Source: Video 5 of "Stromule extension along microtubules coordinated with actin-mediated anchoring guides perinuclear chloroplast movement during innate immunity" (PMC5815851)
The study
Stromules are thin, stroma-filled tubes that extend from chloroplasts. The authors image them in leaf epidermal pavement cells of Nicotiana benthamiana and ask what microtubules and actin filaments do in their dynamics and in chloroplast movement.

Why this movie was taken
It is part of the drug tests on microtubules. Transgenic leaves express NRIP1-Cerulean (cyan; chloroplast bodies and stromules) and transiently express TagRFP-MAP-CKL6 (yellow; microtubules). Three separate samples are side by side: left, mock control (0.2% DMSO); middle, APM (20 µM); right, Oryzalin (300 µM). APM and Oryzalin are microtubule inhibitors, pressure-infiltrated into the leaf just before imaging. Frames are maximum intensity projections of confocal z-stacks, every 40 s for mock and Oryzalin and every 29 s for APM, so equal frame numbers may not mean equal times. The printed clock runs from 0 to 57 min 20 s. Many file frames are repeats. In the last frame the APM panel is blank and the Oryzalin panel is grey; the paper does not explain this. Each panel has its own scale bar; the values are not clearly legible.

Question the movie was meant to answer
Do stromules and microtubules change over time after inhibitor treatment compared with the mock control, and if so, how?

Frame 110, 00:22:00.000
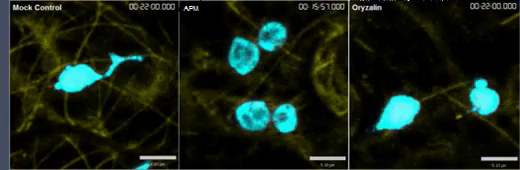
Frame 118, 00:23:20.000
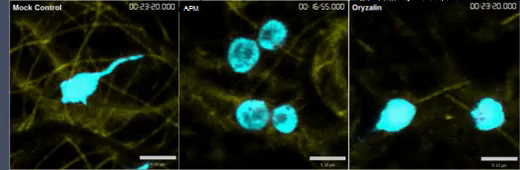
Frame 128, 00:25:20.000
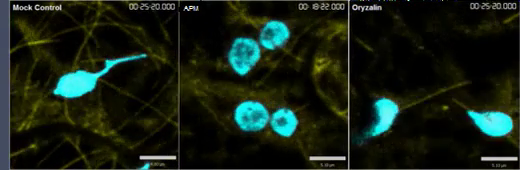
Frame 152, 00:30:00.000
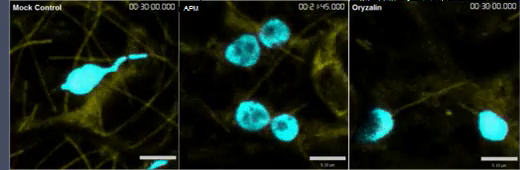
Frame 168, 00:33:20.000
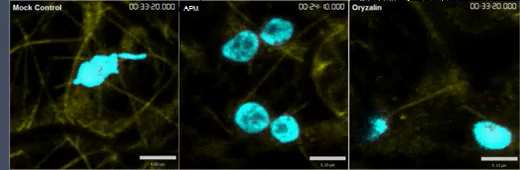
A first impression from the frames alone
A bright MAP-CKL6 spot keeps its brightness while filaments fade, and moves in runs and long pauses. Seen: the spot is at the chloroplast edge at 21:20, lingers in one region from about 24:40 to 30:00, shifts quickly roughly parallel to the long filament by 32:40, and stays nearly still from about 34:40 to 42:00 with a faint tail near the site of the earlier short remnant. It then moves away in steps. It remains bright while the filament beside it dims strongly, and is sometimes double (24:40). Inference: it could be a marker or tubulin aggregate, a severed stable bundle, or TagRFP cargo in a vesicle or lytic compartment, docking and moving on actin. Its persistence means that marker dimming on filaments is not simply equal bleaching of all TagRFP.

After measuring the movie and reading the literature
A bright marker dot outlasts drug-dissolved microtubules
In one leaf cell treated with a microtubule-dissolving drug, one bright dot in the microtubule-marker colour lingers for 35 minutes with pauses and a few jumps while filaments fade, but a similar, stationary dot occurs in a movie made without the drug, so it is probably ordinary marker-filled debris or a vesicle.

The tests that would identify this dot (a marker-free control, actin and vacuole markers, the raw stack, counts with and without drug) cannot be run here. What follows is one track in one cell.

Oryzalin dissolves microtubules; the paper says marker then appears in the cytosol while remnants persist. The first reader noticed a bright marker dot that outlives fading filaments and moves in starts and stops.

A dot is there. After discarding repeated frames, a compact unsaturated spot was found at 54 of 54 time points from 21:20 to 56:40. Until 42 min it dims about as the filament does (ratio 45, 42, 51). Later it brightens while the filament fades, and the ratio reaches 113. So 'keeps its brightness while filaments fade' holds clearly only for the last 15 minutes.

Pauses are real in that a spot stays within a fraction of a micrometre for minutes. Runs are less safe. Three of 53 steps exceed 3 um, too many for simple diffusion, but these are also the steps where a different particle could have been picked up, and other spots do appear at 36:40 and 44:40. The dot passed beside the long filament, about 0.7-1.3 um away after correcting for the filament's own offset. It then rested 7.5 min at the end of a filament stub; this is the 'faint tail', which remains after the dot leaves. Three of four pauses were away from visible filaments.

The brightness inference is weak. Most images in the study were deconvolved, bleach-corrected and equalized, which would make a stable object seem to brighten. The late ratio shows that dot and filament differ, but filaments are also dissolving, and the dot may not contain TagRFP.

Is drug needed? Of three other movies, drug-free Video 4 has a marker-coloured dot at 14 strong time points; unlike this one it stays put and fades. None was noticed in sampled frames of Videos 3 and 11 or of mock. APM has transient bright spots. Automatic counting failed, so a drug link is neither supported nor excluded.

The best account is a particle of concentrated marker, aggregate or vesicle, carried in the cytoplasm; its makeup and motor are untested. Figure 3, which shows this experiment, ends at 15 min, and I found no description of the dot. Puncta of a microtubule-associated protein after oryzalin are known for ACIP1. What remains new is a single time-lapse example, of low interest.

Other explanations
1) Severed fragment or stable bundle: about 10%. For: spot rested 7.5 min at the end of a surviving stub (tightest pause). Against: mostly round, brightens late while filaments fade, leaves the stub intact, otherwise 0.7 um or more from the filament.
2) Autofluorescent or non-TagRFP particle: about 15%. For: it does not fade; no marker-free control; would give exactly this display after bleach correction. Against: the similar Video 4 spot fades, though focus could do that.
3) Several particles linked as one: about 35% that at least one link is wrong (overlaps the others). For: all three steps above 3 um are doubtful links; other spots at 36:40 and 44:40.
4) Drug-induced condensation of released marker: about 5%. For: the paper reports more marker in the cytosol after drug; no spot noticed in mock. Against: bright from its first clear frame beside a chloroplast; a drug-free spot exists in Video 4.
5) Compression, drift or saturation artefact: below 2%; spot present at 54 of 54 time points, filament nearly fixed, none saturated.
6) Equal bleaching of all TagRFP: the late ratio (76, 113) disagrees, but the ratio to 42 min (45, 42, 51) does not, and depolymerization is mixed in. Mock filament contrast also falls, 28 to about 17.

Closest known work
Nearest: PMC3930583 (opened). GFP-ACIP1, a microtubule-associated plant protein, forms numerous punctae throughout the cell after 10 uM oryzalin, and has some punctae off microtubules without drug. Same: a microtubule-associated fusion in puncta after oryzalin. Differs: other protein, hypocotyl, 8 h treatment, no tracking in the passages read. Left as new: only a single time-lapse example with another marker.
PMC5815851 (source, opened): same movie; remnants and diffuse marker, no spots described.
PMC10237443 (opened): Tau-peptide GFP fibres survive 50 uM oryzalin for 3 h; fibres, not dots.
PMC10656550 (opened): actomyosin-aided delivery of small cellulose-synthase compartments; different cargo.
PMC12693804 (abstract only): hyperstable microtubules on actin-moved lipotubuloids; much larger objects.
PMC4207750 (abstract only): TagRFP as a red tag in tandem autophagy reporters in mammals; a lead only.
The original CKL6 paper was not found.

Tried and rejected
Automatic blob counting across panels: rejected, because it scored filament crossings and panel edges (86 hits in mock, 42 in APM, 70 in Oryzalin); no frequency comparison is claimed. Temporal-outlier detection in Videos 3, 4 and 11 (75, 204 and 611 hits): rejected, moving filaments dominated. First peak listing, truncated, replaced by the gated tracker of a check. The 20:40 entry was left out, as the spot cannot be told from the chloroplast edge. My first statement that the spot ran within 0.2-0.8 um of the filament was withdrawn: that distance was to a fixed line, not the filament. Drift, saturation and repeated frames do not explain the spot.

